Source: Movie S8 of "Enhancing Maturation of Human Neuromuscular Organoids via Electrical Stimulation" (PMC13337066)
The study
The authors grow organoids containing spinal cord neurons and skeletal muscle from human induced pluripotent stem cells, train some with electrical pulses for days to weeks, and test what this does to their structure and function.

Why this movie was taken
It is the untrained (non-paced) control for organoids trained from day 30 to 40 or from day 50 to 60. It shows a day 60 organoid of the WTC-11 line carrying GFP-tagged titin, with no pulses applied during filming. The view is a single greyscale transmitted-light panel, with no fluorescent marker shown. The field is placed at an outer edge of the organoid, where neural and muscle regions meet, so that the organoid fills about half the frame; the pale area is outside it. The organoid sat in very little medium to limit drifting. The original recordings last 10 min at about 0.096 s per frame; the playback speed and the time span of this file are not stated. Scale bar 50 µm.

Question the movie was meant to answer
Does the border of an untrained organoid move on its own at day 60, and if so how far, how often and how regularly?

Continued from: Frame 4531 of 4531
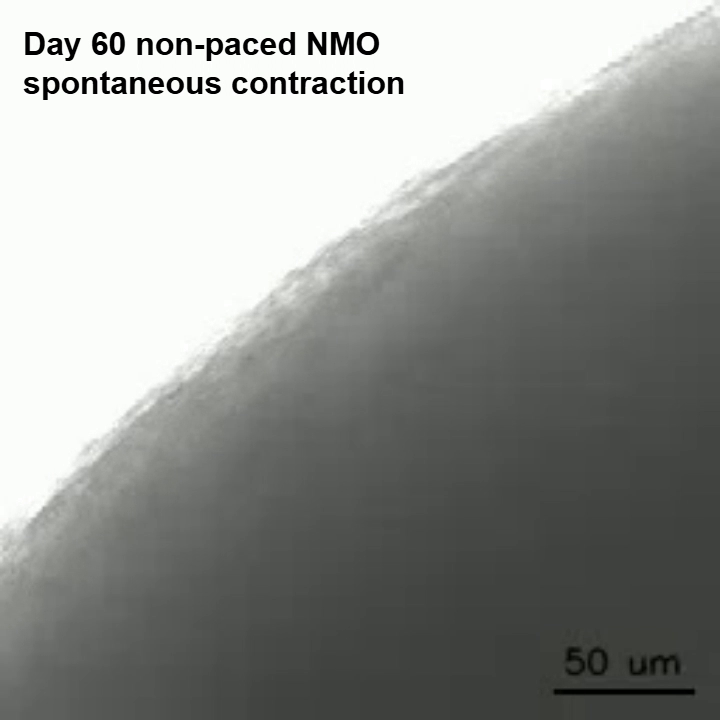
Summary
In this organoid, a motor neuron should excite a muscle fibre by releasing acetylcholine, or the fibre should fire on its own. Calcium release then lets myosin shorten the sarcomeres, and fibres acting together would pull the border until calcium is pumped back. With no pulses applied, the movie tests only this internal activity.

What the tissue mostly did was drift. Its margin moved outward by about 40 µm, keeping its arc and slowing toward the end. Three companion day 60 recordings, one of another untrained organoid, also drift outward by about 30–50 µm and slow, so the drift probably comes from how the organoids sit in little medium. Early on there was a wobble of about 1 µm near frame 80 and an outward step of about 2 µm at frames 865–881, partly undone. Then came two pulls. From about frame 2490 (4 min at the recorded cadence) one flank moved inward by 4–4.5 µm in about 20 frames and was back after about 70 more. From about frame 4073 (6.5 min) it moved inward by 4.5–5 µm in 16–24 frames and was back by about frame 4145. Both fit brief muscle activity, but a reversible tilt of the organoid remains possible.

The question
Largely answered for movements lasting a second or more. The border moves without pulses, but most of that motion is probably passive drift. How far: two candidate contractions displaced the thin-edged flank by about 4–5 µm, and the far flank less. How often: two in 4531 frames, about 7 min at the recorded cadence, or 10 min if the file spans the whole recording. With the border measured every eighth frame, other movements of more than about 1 µm were limited to the two early ones; isolated shorter or smaller twitches could be missed. How regular: two pulls give one interval, about 1,600 frames, so regularity cannot be measured. The movie cannot prove that muscle caused either pull, nor that motor neurons drove it. In the companion movies the same kind of quick-in, slower-out pull reached about 20 µm once in a late-trained organoid and roughly 14–80 µm five times in an early-trained one, while the other untrained organoid showed only three dips of about 1 µm. That agrees with weak untrained activity, but one or two organoids per condition cannot establish an effect of training.

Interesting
First, the two pulls are nearly copies: the arc swings about 1.4–1.5° as a nearly rigid piece, the same flank goes in, and the surface slides the same way. This suggests the same muscle group recruited twice, probably pulling from beyond the visible edge, or an organoid that tilts about one fixed support. Moderate confidence in the match, low in the cause. Imaging the whole organoid, with titin-GFP and calcium, would separate these.

Second, each pull took about two seconds to develop and several to recover, slower than a single skeletal twitch. Repeated firing, slow calcium reuptake in immature fibres or viscous surrounding tissue could each prolong it. Moderate confidence in the time course, low in the cause. Fast calcium imaging, curare, which stops spontaneous contractions in human sensorimotor organoids (PMC8346474), and indentation of relaxed tissue would separate these.

Third, the outward step at frame 865 came about 1,620 frames before the first pull, which came about 1,580 frames before the second. If that step was a contraction elsewhere pushing this side out, the organoid may have a slow rhythm of about two and a half minutes. In the other untrained organoid the three small dips were about 1,060–1,100 frames apart. Low confidence: three events of unlike direction could be spaced this way by chance. Recordings of an hour, covering the whole organoid, would test it.

